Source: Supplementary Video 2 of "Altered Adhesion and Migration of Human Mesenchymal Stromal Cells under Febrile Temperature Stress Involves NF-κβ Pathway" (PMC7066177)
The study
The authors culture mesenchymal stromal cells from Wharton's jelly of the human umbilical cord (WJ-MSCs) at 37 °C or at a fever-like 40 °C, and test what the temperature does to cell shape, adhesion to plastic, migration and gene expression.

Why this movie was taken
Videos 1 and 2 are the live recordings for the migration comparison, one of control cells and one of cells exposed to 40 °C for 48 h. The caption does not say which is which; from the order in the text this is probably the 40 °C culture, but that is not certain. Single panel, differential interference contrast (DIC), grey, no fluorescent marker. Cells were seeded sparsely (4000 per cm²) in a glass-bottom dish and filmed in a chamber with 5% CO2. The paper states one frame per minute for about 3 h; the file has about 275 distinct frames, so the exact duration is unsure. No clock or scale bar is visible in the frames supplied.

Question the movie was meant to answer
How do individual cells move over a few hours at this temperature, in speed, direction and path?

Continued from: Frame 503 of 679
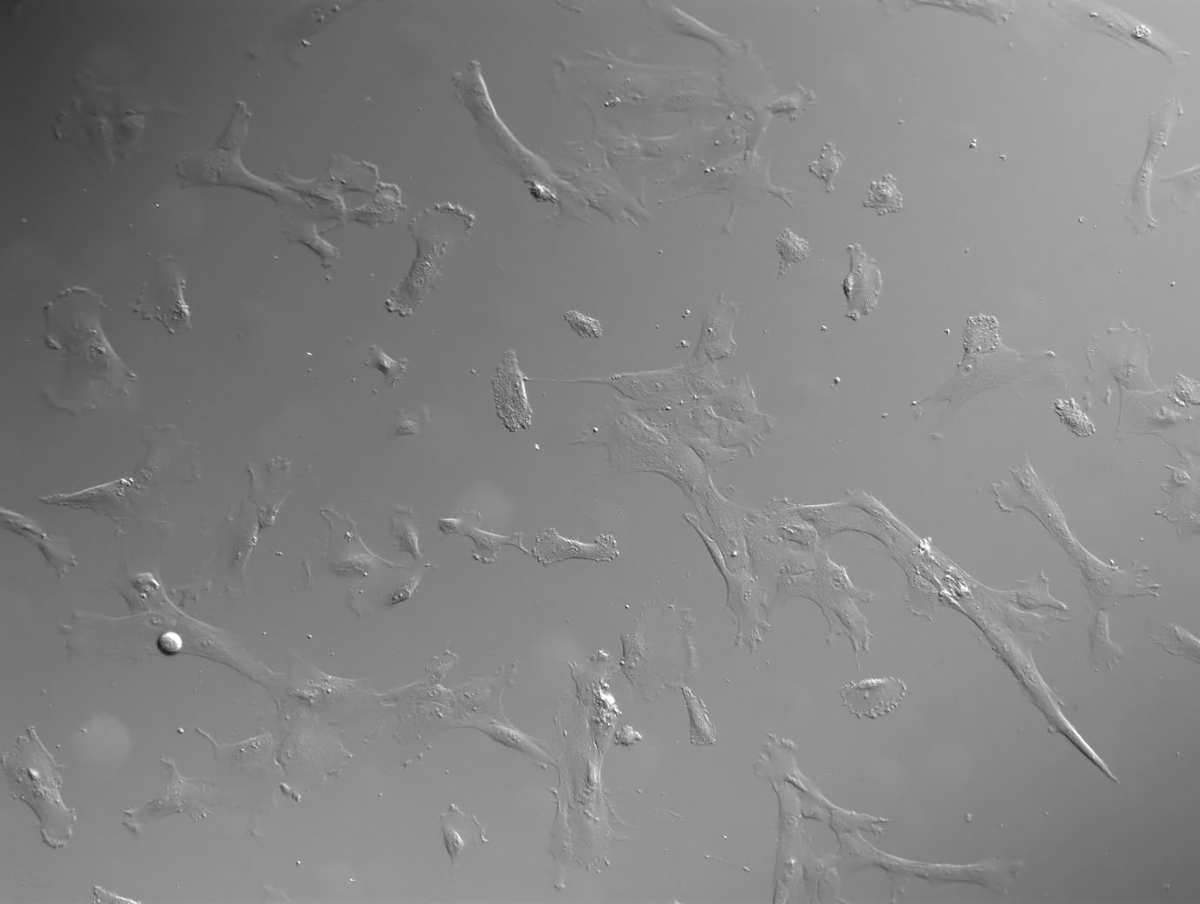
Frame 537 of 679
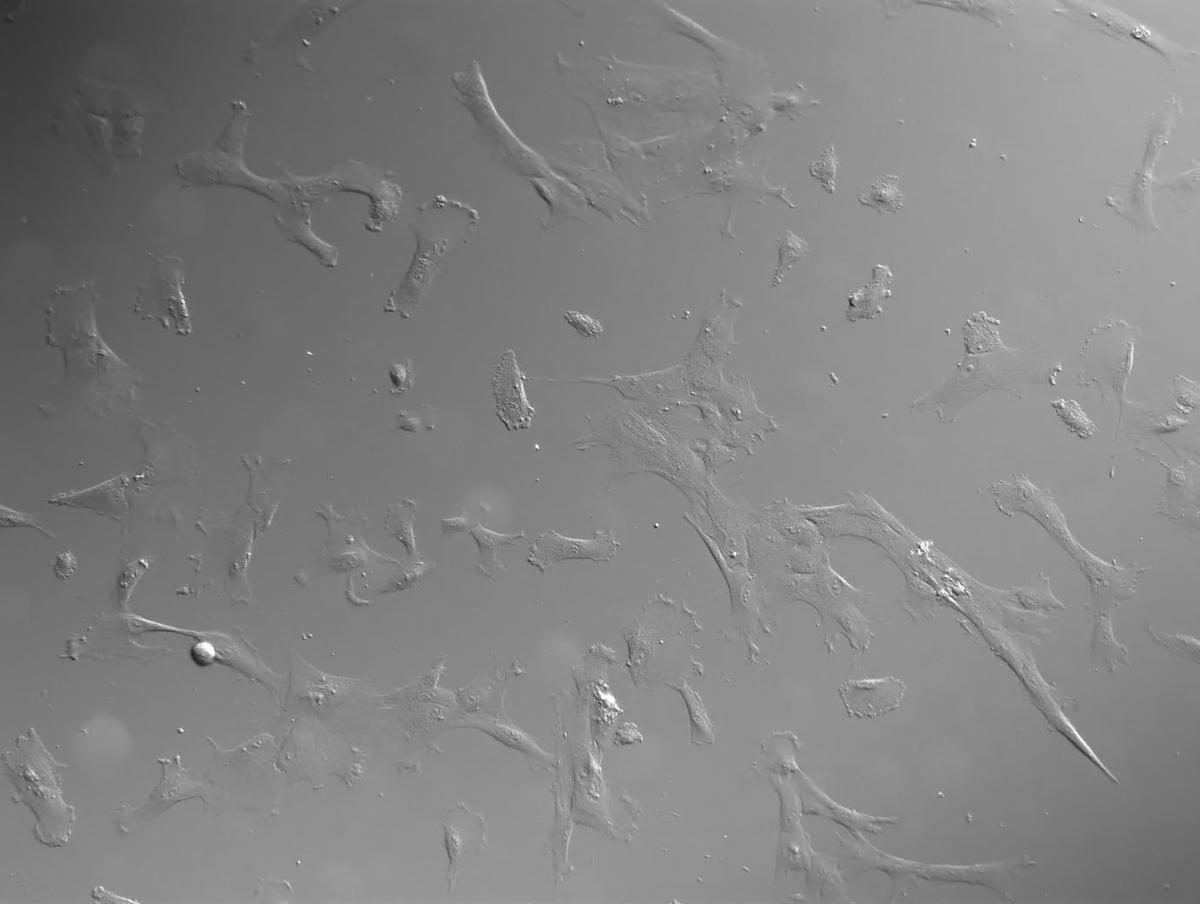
The ball-bearing cell in the lower-left cluster shows staged loss of anchorage. Midway, its upper shoulder lets go along one side in a quick step, leaving a narrow stalk to a granular tip and small knobs where the edge had been. The broad left sheet holds longer, then gathers late into a taut strand, leaving a remnant at its former foot. Losing one anchor may have shifted load onto the others, with myosin II tension then outpulling them. The undivided ball moves inward with the collapsing sheet, further evidence that it rides on this cell.

Around mid-interval, the left-edge cell's lower end pinches off as a small granular body, and the branched upper-left cell's ruffled sheet condenses into a curved limb. Late on, the small two-cell chain left of the central group parts, and the refractile crescent cell at upper right contracts.

Spreading continues too: the faint sheet beside the lower-central cell widens into a ruffled fan reaching its spindle neighbour, consistent with actin-driven protrusion.

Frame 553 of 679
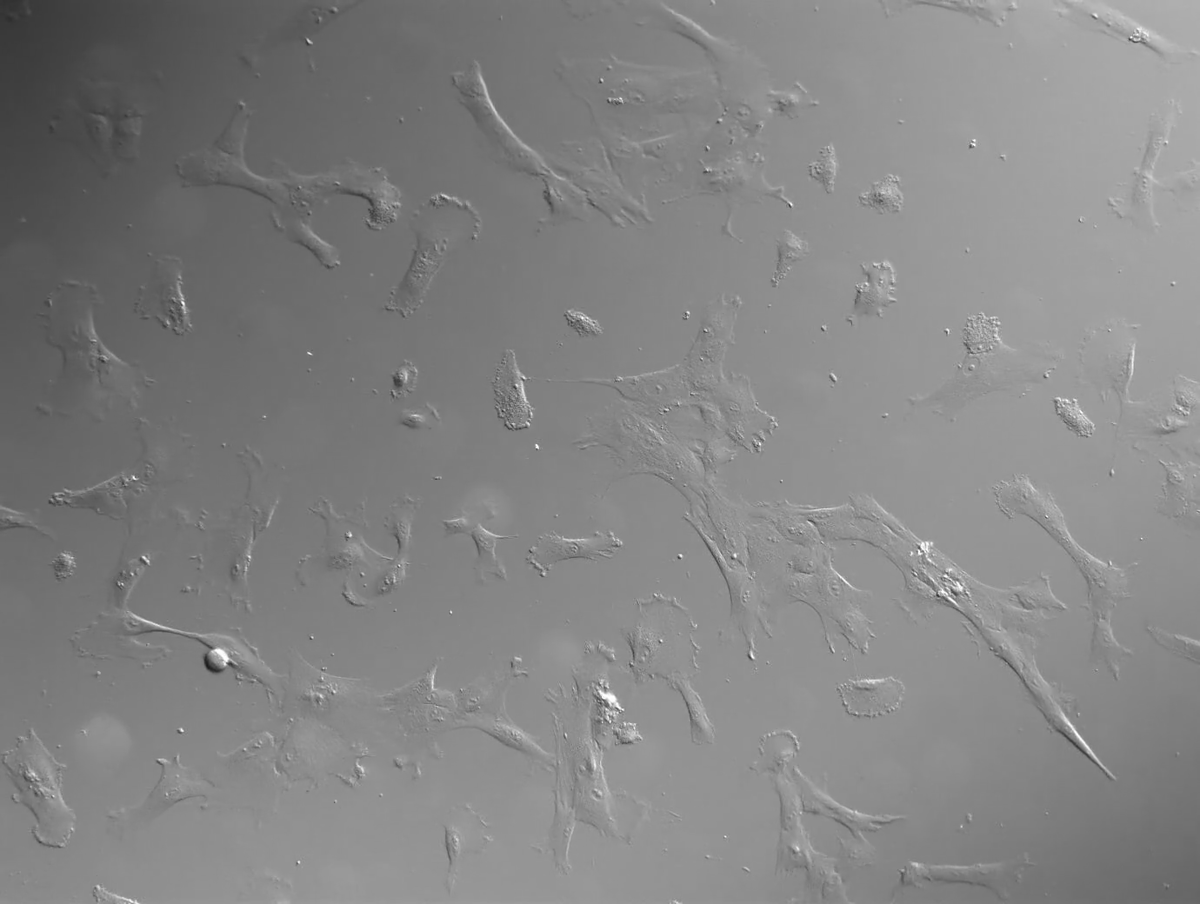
Renewed spreading dominates this interval, and it begins soon after the last collapse. In the lower-left cluster, the ball-bearing cell's taut strand stays narrow, but a very thin sheet with a ruffled rim opens beside its left end by mid-interval, taking in the area of the abandoned foot. Actin-driven protrusion there probably starts from adhesions or membrane that survived the retraction. The undivided ball shifts a little farther along the strand toward the cluster, so tension may still be pulling its host inward.

The crescent cell at upper right, contracted at the last note, flattens into an angular, ruffled body. Two small bodies left of the central group also spread, one gaining a ruffled rim and the other tapering.

Release continues elsewhere: late on, the branched cell at the bottom loses its long right limb in a quick step. The limb's inner end becomes blunt while its far end stays put, suggesting that contraction broke the neck while distal adhesions held, though two overlapping cells parting would look similar.

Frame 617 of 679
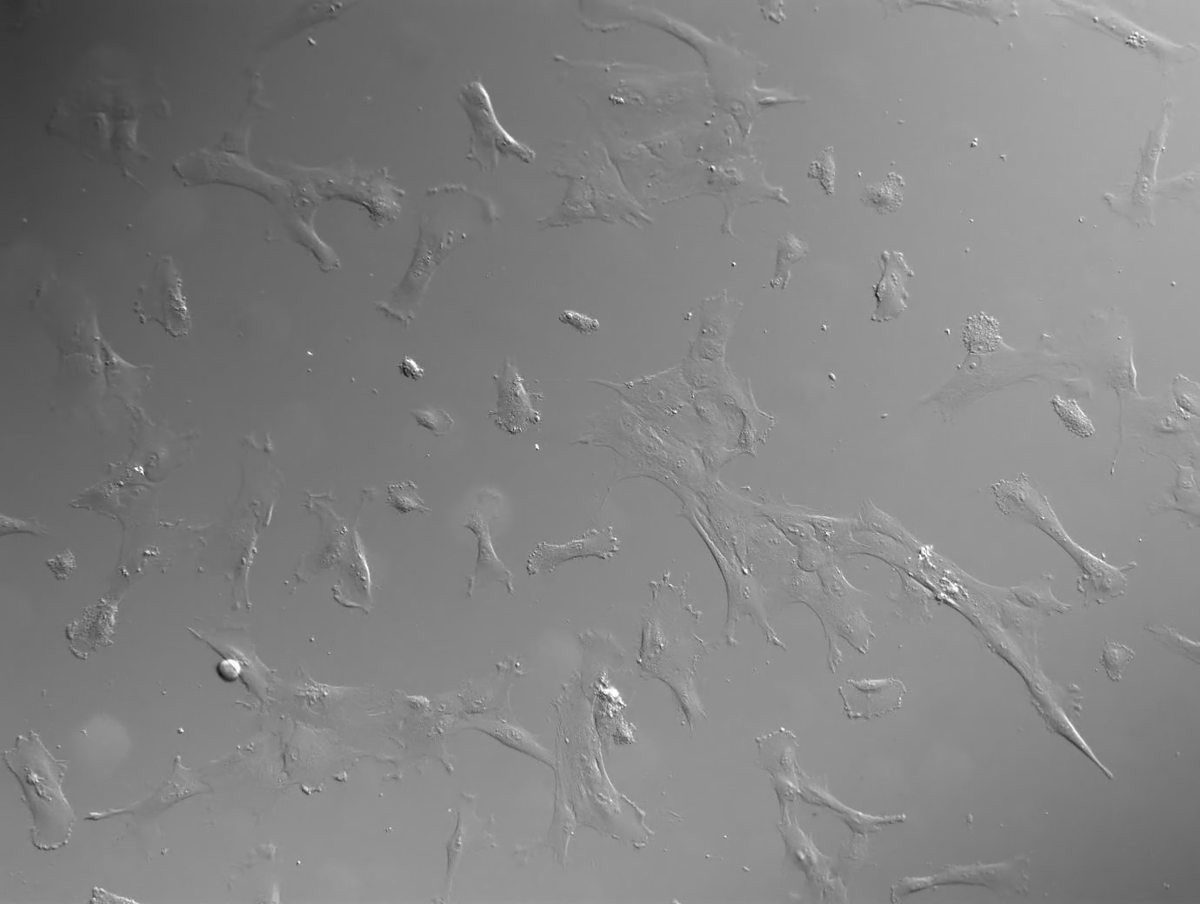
The ball-bearing cell's taut strand finally breaks. It holds for nearly two-thirds of the interval, then parts in one quick step: the right stump recoils to a point beside the still undivided ball, while the left end gathers at the thin ruffled sheet and fills it with granular cytoplasm. The sheet therefore belonged to the left body, either a neighbouring cell or a severed piece that kept its adhesions. Myosin II tension probably broke the neck between two anchored ends.

The same pattern recurs elsewhere. The long curved cell at upper centre parts first, its upper half shortening while its lower part stays spread as a triangle. The right-hand spindle sheds its lower foot at about the same time, and the foot rounds up and later regains a ruffled margin. The U-shaped cell left of centre loses its right arm, which balls up and then respreads similarly. The thin strand from the central group, which I called balanced, fails differently: its far end lets go of the granular neighbour early, and it then dwindles slowly to a faint thread without any recoil of the body behind it, so it carried little load.

Spreading is slower: the small lower-left cell lengthens away from the cluster, and the lower-central cell fans out its right foot.

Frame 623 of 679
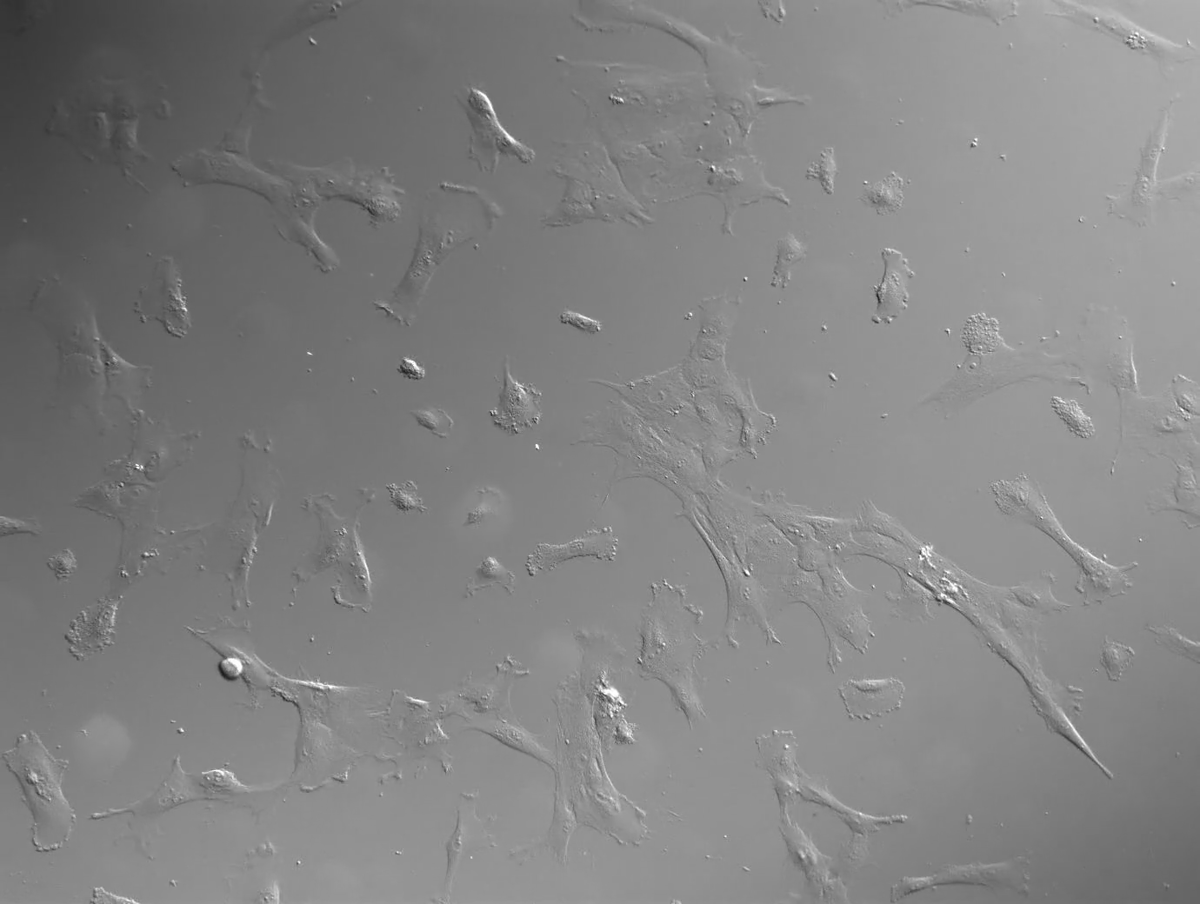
The lower-left cluster loses the thin sheets bridging it to its left-hand neighbour in two quick steps. First a gap opens between them: the cluster's side draws into a steep, smooth edge, while the neighbour's sheet pulls back to a curved margin. After a brief pause, the neighbour's remaining sheet gathers into a thick granular mound, and the sheet beneath the ball collapses into a taut ridge along the cluster's upper border. A slender arched strand still joins the two sides below. That sequence fits load passing from failed adhesions to those that remain, probably under myosin II tension, although two independent releases remain possible. The ball stays with its host's narrowed arm, undivided.

In the first step too, the small forked cell left of the central group parts at its waist. Its lower half shortens into a compact body still held by thin legs, leaving a small remnant above, as contraction between two anchored ends would produce. Most other cells barely change, so this tension release is local.

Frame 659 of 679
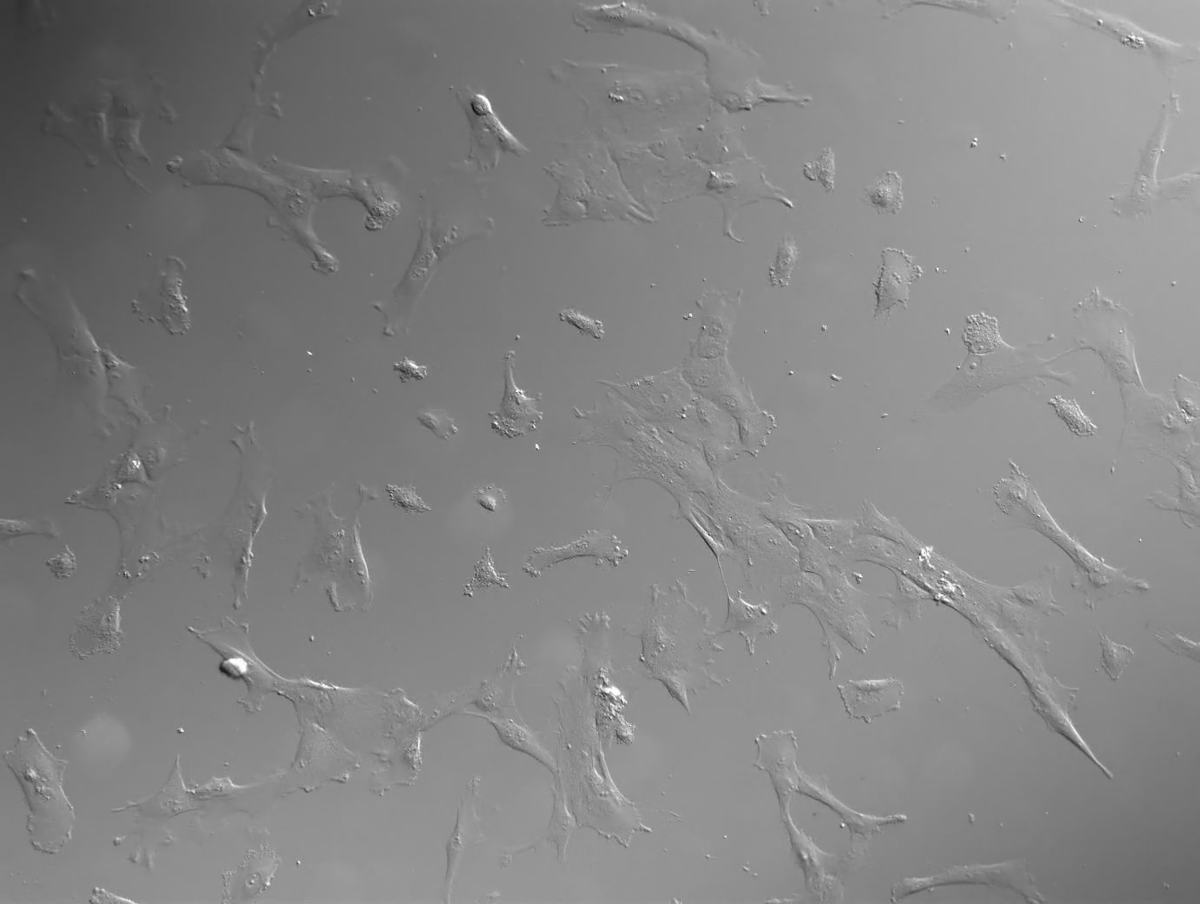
The lower-left cluster's right side fails after holding for most of the interval. Its broad sheet then draws back in one quick step, gathering into an upright granular ridge, while a thin arched strand still joins it to the branched cell beside the lower-central cell. The smooth concave edge suggests that this strand now carries tension from both sides, probably through myosin II.

The U-shaped cell at upper left of centre loses its curled top and narrows to a forked spindle, and midway a small body left of centre condenses inside its ruffled rim. From mid-interval, the central group's lower leg collapses to a thin strand above its foot, which remains spread as a ruffled body.

Recovery is gradual: the mound left of the cluster flattens and puts out prongs, and the left-edge cell reaches its granular neighbour again. Beneath the ball a ruffled sheet opens, and the ball, undivided, becomes oval. It may be starting to flatten, or to lengthen as the smaller round cells did before they cleaved; passive deformation by its host is also possible.

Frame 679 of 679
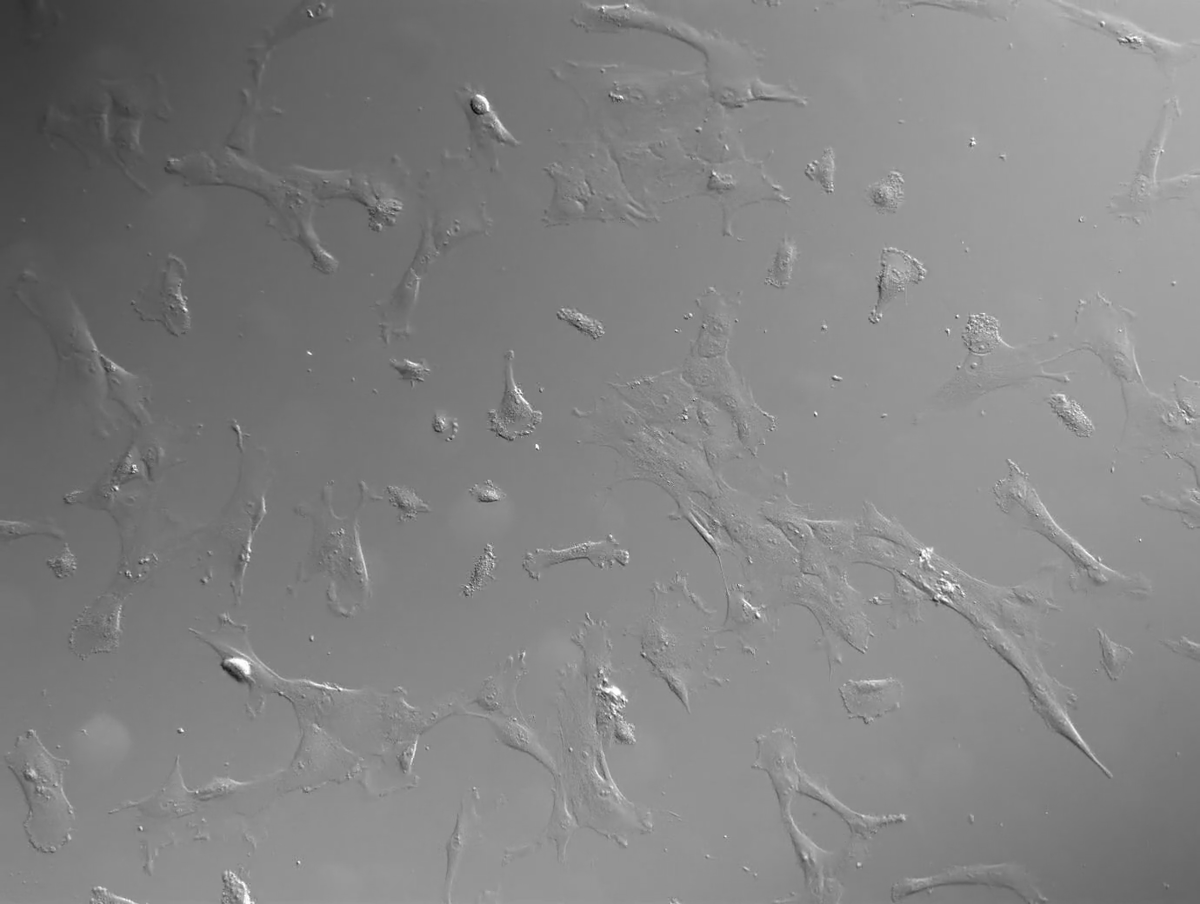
The cells end the recording as they have spent it, rearranging their anchors while most bodies stay put. Mid-interval, the small triangular cell left of the central group narrows into a granular spindle, and within a step or two a small cell at the bottom edge condenses. At upper right, the ruffled polygonal cell changes more gradually: it draws its lower end into a tail while its broad upper rim widens, a polarised shape that could precede crawling, though its body hardly moves. The field as a whole changes no faster than usual, so these are separate events rather than one disturbance.

Nearby, the central group's lower foot shrinks to a knob, leaving remnants, so the foot that seemed to hold has largely released. The sheet beside the lower-central cell also retracts, leaving small knobs. The ball lengthens further, and its outline turns irregular as it lies along its host. It has not cleaved by the last frame, so a late flattening fits best, but the start of a division cannot be excluded.

Overall, these cells remodel far more than they migrate; this recording alone cannot assign that to temperature.

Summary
Mesenchymal stromal cells crawl by coupling actin-driven spreading and new adhesion at one edge to myosin II contraction and release at another. Here, these steps seldom combined into travel. Spread cells repeatedly lost an anchor in a quick step, recoiled, then slowly rebuilt ruffled sheets. Quick release and slow recovery fit stored tension outpulling adhesions, although neither myosin nor adhesions were labelled.

The lower-left cluster began reshaping before frame 49. The upper group came apart in two steps between frames 105 and 117 and was respreading by 189. Around 205 to 225 cells shed limbs that stayed attached as small bodies. The cluster lost its arching limb at about 430, much of its left anchorage by 535 and a taut strand near 595, yet some cells were still spreading at 679. Two small round cells cleaved in two, near frames 105 and 127; each pair later drew back into one outline, and the second may have parted again near 335. The file's roughly 275 distinct frames would last about 4.6 h at one per minute, against the stated 3 h, so these times are frame numbers only.

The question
The movie answers this partly. Most traceable cells show little net displacement and no shared direction; their edges move back and forth while bodies stay near their starting places. Frames 1, 189, 395, 537 and 679 show this best. Among compact, isolated cells that could be followed automatically, the median net displacement over 100 frames of the file was about 5 pixels, a tenth of a cell width, and the path was about half as straight as a direct line. In the paired recording, likewise of uncertain condition, it was about 8 pixels and straighter, and that field as a whole was rearranged more completely by its end. It also held more cells and many more refractile round ones. If this is the 40 °C culture, its cells shift less far than the controls. The difference is small, it rests on one field each with different crowding, and spread cells that merge or sever could not be tracked, so it cannot be assigned to heat. Without a scale bar or secure timing, I cannot give speeds.

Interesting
First, limbs separate and persist as small granular bodies, notably around frames 205 to 225 and at 477. Some could be nucleus-free fragments able to adhere and spread; fibroblasts with their nuclei removed do respread (PMC7500557). I am moderately confident that severing occurs, but less so that the pieces lack nuclei, because overlapping cells could simply part. Thin cells also part into two bodies in the paired recording, so this is not peculiar to one temperature. Live nuclear and membrane labels would decide.

Second, cleaved cells come back together. A furrow that regresses would leave one cell with two nuclei, and heat stress is reported to promote cytokinesis failure in cancer cell lines (PMC6721694). However, in the paired recording too, round cells cleave and then respread as one outline, so heat is not needed to explain it; overlapping daughters or stress from filming are possible. I am fairly confident of the cleavage and unsure of the fusion. Labelled histone and membrane would tell.

Third, a ball on the lower-left cluster rounds up by about frame 17 from a spread, nucleated lobe, stays round for more than 600 frames and lengthens only after about 645, without cleaving. Examples in the paired recording cleave after roughly 80 to 120 frames of roundness. An arrested mitosis, an injured cell or a loosely attached cell riding on its host would all fit. Its persistence is clear, its identity is not. Labelled histone, a viability dye and longer filming would separate these.

Distant cells sometimes release close together, but the rest of the field changes at its usual pace then, so neither a recording gap nor a shared disturbance is needed to explain it.

